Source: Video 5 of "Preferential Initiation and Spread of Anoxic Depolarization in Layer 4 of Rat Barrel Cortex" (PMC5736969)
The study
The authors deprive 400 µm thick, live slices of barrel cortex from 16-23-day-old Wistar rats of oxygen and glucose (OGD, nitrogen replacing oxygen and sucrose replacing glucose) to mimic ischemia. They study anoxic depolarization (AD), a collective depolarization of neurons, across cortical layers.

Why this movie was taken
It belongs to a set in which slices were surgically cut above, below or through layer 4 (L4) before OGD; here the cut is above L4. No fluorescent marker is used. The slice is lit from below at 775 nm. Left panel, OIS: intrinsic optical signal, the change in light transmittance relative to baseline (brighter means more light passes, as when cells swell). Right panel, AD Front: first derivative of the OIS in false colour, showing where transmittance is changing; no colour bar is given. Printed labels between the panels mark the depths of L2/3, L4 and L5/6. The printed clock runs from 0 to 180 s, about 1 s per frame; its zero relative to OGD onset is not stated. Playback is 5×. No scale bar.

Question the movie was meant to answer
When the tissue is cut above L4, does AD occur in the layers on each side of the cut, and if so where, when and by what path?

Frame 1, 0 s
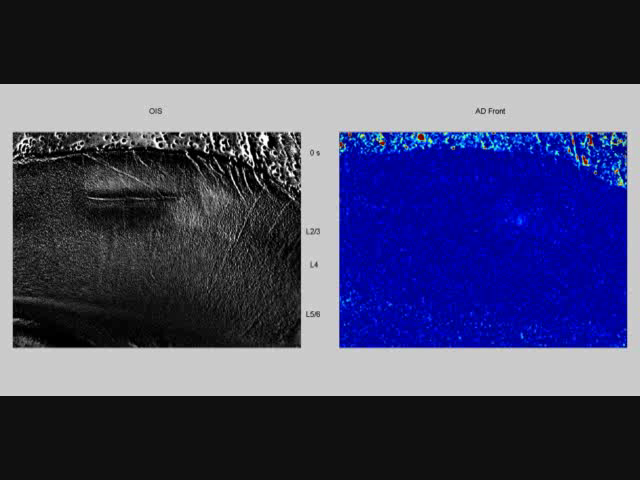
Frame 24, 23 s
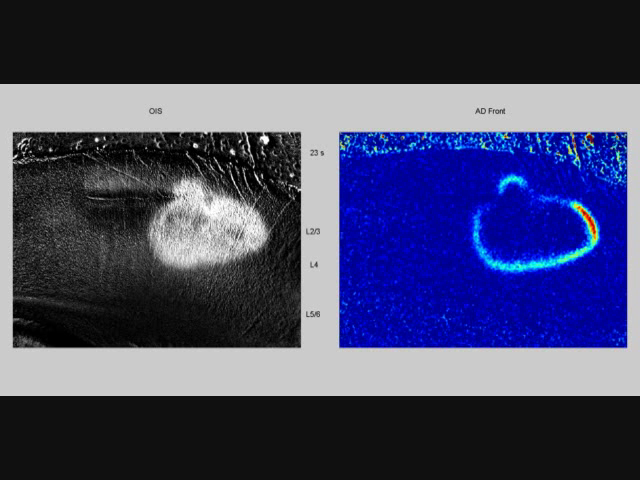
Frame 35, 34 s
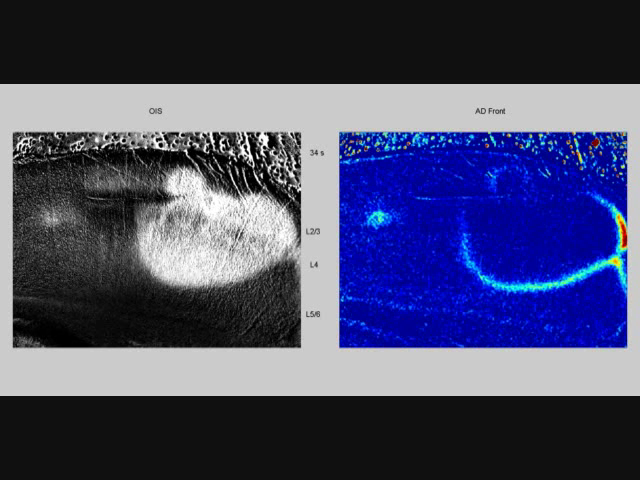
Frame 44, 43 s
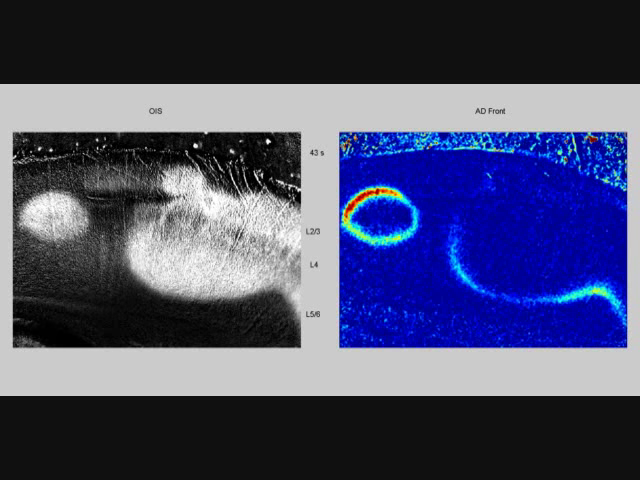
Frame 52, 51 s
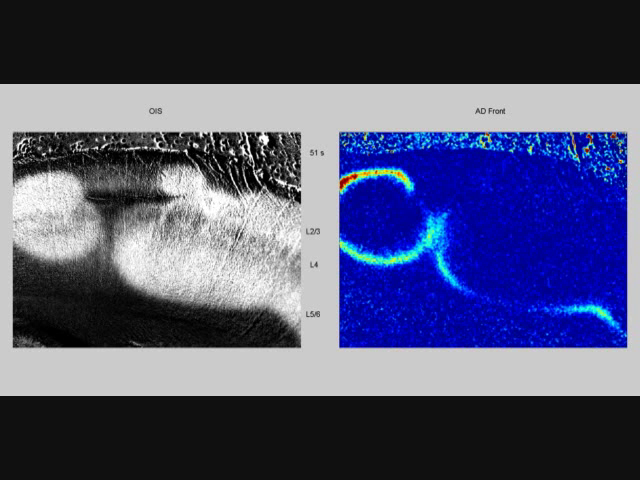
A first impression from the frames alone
The superficial block that already differed at clock 0 is the last to be invaded, and the strong far-end front stops at its border. Seen: at the start, tissue between slit and pia already has raised transmittance, with a fairly sharp border running across the layers in line with the slit's far end. The second wave's superficial lobe carries a very strong derivative at 43-51 s, then fades at about this border by 62 s and barely moves for more than a minute. The block fills last, at about 154-162 s. Inference: the tissue may be pre-altered by the cut (oedema, lost neurons, wider extracellular space, early partial swelling) and so hard to recruit. Resistance may therefore follow tissue state as much as lost L4 contact. If the block had partly swollen before the clip, its late optical change would also be compressed. Displacement relative to the baseline image could produce some of the initial brightness.

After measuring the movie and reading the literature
Cut-off surface tissue depolarizes late, as already reported
In one oxygen- and glucose-starved brain slice, two depolarization waves slow sharply where they enter a surface strip cut off from the deeper layers; the paper already reports such late invasion in four slices, and the strip's unusual early brightness is not shown to be the cause.

The decisive tests cannot be run: raw transmittance before oxygen-glucose deprivation, a second movie cut above layer 4, potassium, voltage and histology are not available. Two tests that could be run did not favour the tissue-state idea.

A slit above layer 4 left a strip of superficial cortex, about 0.5 mm deep and 1.1 mm long, joined to the rest only at its ends. The first reader noted that it already looked different, was invaded last, and stopped the far wave at its border.

Most of what was seen is there. At clock 0 the far half is about twice as bright as equal-depth tissue outside, 84 against 39 grey levels, and stays flat until the waves come. Both of two fronts slow on entering: the far one from 1.54 to 0.09 mm/min, the near one from 1.24 to 0.17, later recovering to 0.50 and doing most of the filling. The far front nearly halts some 130 um inside the border rather than at it. The near front keeps an ordinary width. The strip's middle fills 71-87 s after deep tissue below the slit.

The inference is weaker. On the far side the slowing does match the brightness edge, but the slit ends there too. On the near side slowing begins by the slit tip, ahead of the bright half-rise in the five rows with a clear edge. Equally bright patches elsewhere are recruited early, and brightness does not predict arrival inside the block. Because the signal is divided by a pre-deprivation baseline, an old static injury would cancel; the brightness arose during deprivation, through swelling, movement, or absence of the usual small L2/3 dip. The final level is not compressed.

The paper already reports the main effect: L2/3 lags L5/6 by 88 +/- 19 s in four slices cut above layer 4, and the Fig. 4A legend calls propagation above this cut 'too slow'. This slice is therefore typical, which favours the authors' account that vertical drive from layer 4 normally brings superficial layers in. The layer 4 cut, where the lag is near zero in the movie, is not a clean counterexample: its slit leaves layer 4 tissue on the pial side.

Something still needs explaining: a front moving at 1.5 mm/min at the same depth drops 16-fold within about 130 um, and the other re-accelerates. Altered tissue could do this, as a slice model predicts for wider extracellular space or less neuronal surface, but in one slice this is untested. What remains new is a speed profile and an unexplained brightness, not a cause.

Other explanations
(1) Cut-altered tissue (severed dendrites, compression, cell loss, wider extracellular space) is the main brake, 0.3; it can act together with lost L4 drive. For: abrupt slowing on both sides; a faint lighter rectangle between pia and slit in the micrograph (time relative to OGD not stated); a model in which larger extracellular space or less neuronal surface slows SD. Against: brightness does not predict arrival; near slowing precedes the bright half-rise; the raw rectangle reaches x about 185 but x 160-185 is recruited fast; typical lag. Also OIS is divided by a 100 s baseline, so static injury cancels: the brightness arose during OGD.
(2) Geometry/curvature at the slit tips, 0.1. For: slowing starts at the tips, and both brightness borders lie close to them. Against: corridor (about 45 px) is far wider than the front (about 10 px); the near front re-accelerates; movie 7 slows only about 2-fold.
(3) Early brightness is displacement, or absence of the small pre-AD L2/3 dip (about -5%, Fig. 1C), unrelated to resistance: 0.5 for the brightness, not exclusive. For: bright above and dark below the slit. Against displacement: texture only slightly higher in the block (22 against 17) and decorrelating alike; the group reports swelling starting minutes after aSD. Needs raw frames.
(4) Block already depolarized, under 0.05: it later carries a front to full amplitude.
(5) Saturation or slit shadow, under 0.05: late on own half-maximum too.

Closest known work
PMC5736969 (source, opened) is nearest: the same late, slow fill in this slice and as a mean in n = 4. Left as new: the speed profile of the two fronts, the near-halt about 130 um inside, the re-acceleration, and the unexplained early brightness.
PMC9410770 (opened): model; SD slows with larger extracellular space or less neuronal surface. Same principle, simulated, no cut.
PMC8094470 (opened): SDs halt early in normal ACSF but cover the cortex in OGD; no cut.
PMC6305551 (opened): OGD swelling and displacement, from minutes after aSD; bears on the artefact rival.
PMC10034194 (passages): neonatal aSD crosses the whole cortex.
PMC10676372 (abstract only): partial superficial SDs in vivo, the opposite pattern.
Six searches found no paper linking an early-bright, cut-isolated block to AD slowing.

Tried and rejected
Brightness as predictor of arrival: rejected. Brightness border as the brake line: confounded on the far side, mismatched on the near side. Full stop at the border: rejected. Compressed final level: rejected. Frame repeats and saturation: rejected. My own earlier argument that movie 7 shows lost L4 contact is insufficient: withdrawn, because its slit leaves L4 tissue on the pial side and its fronts do slow up to about 2-fold. My earlier statement that its slit is much shorter is uncertain: shorter as drawn in Fig. 4 but of similar dark extent in the movie. Displacement: disfavoured, not excluded.

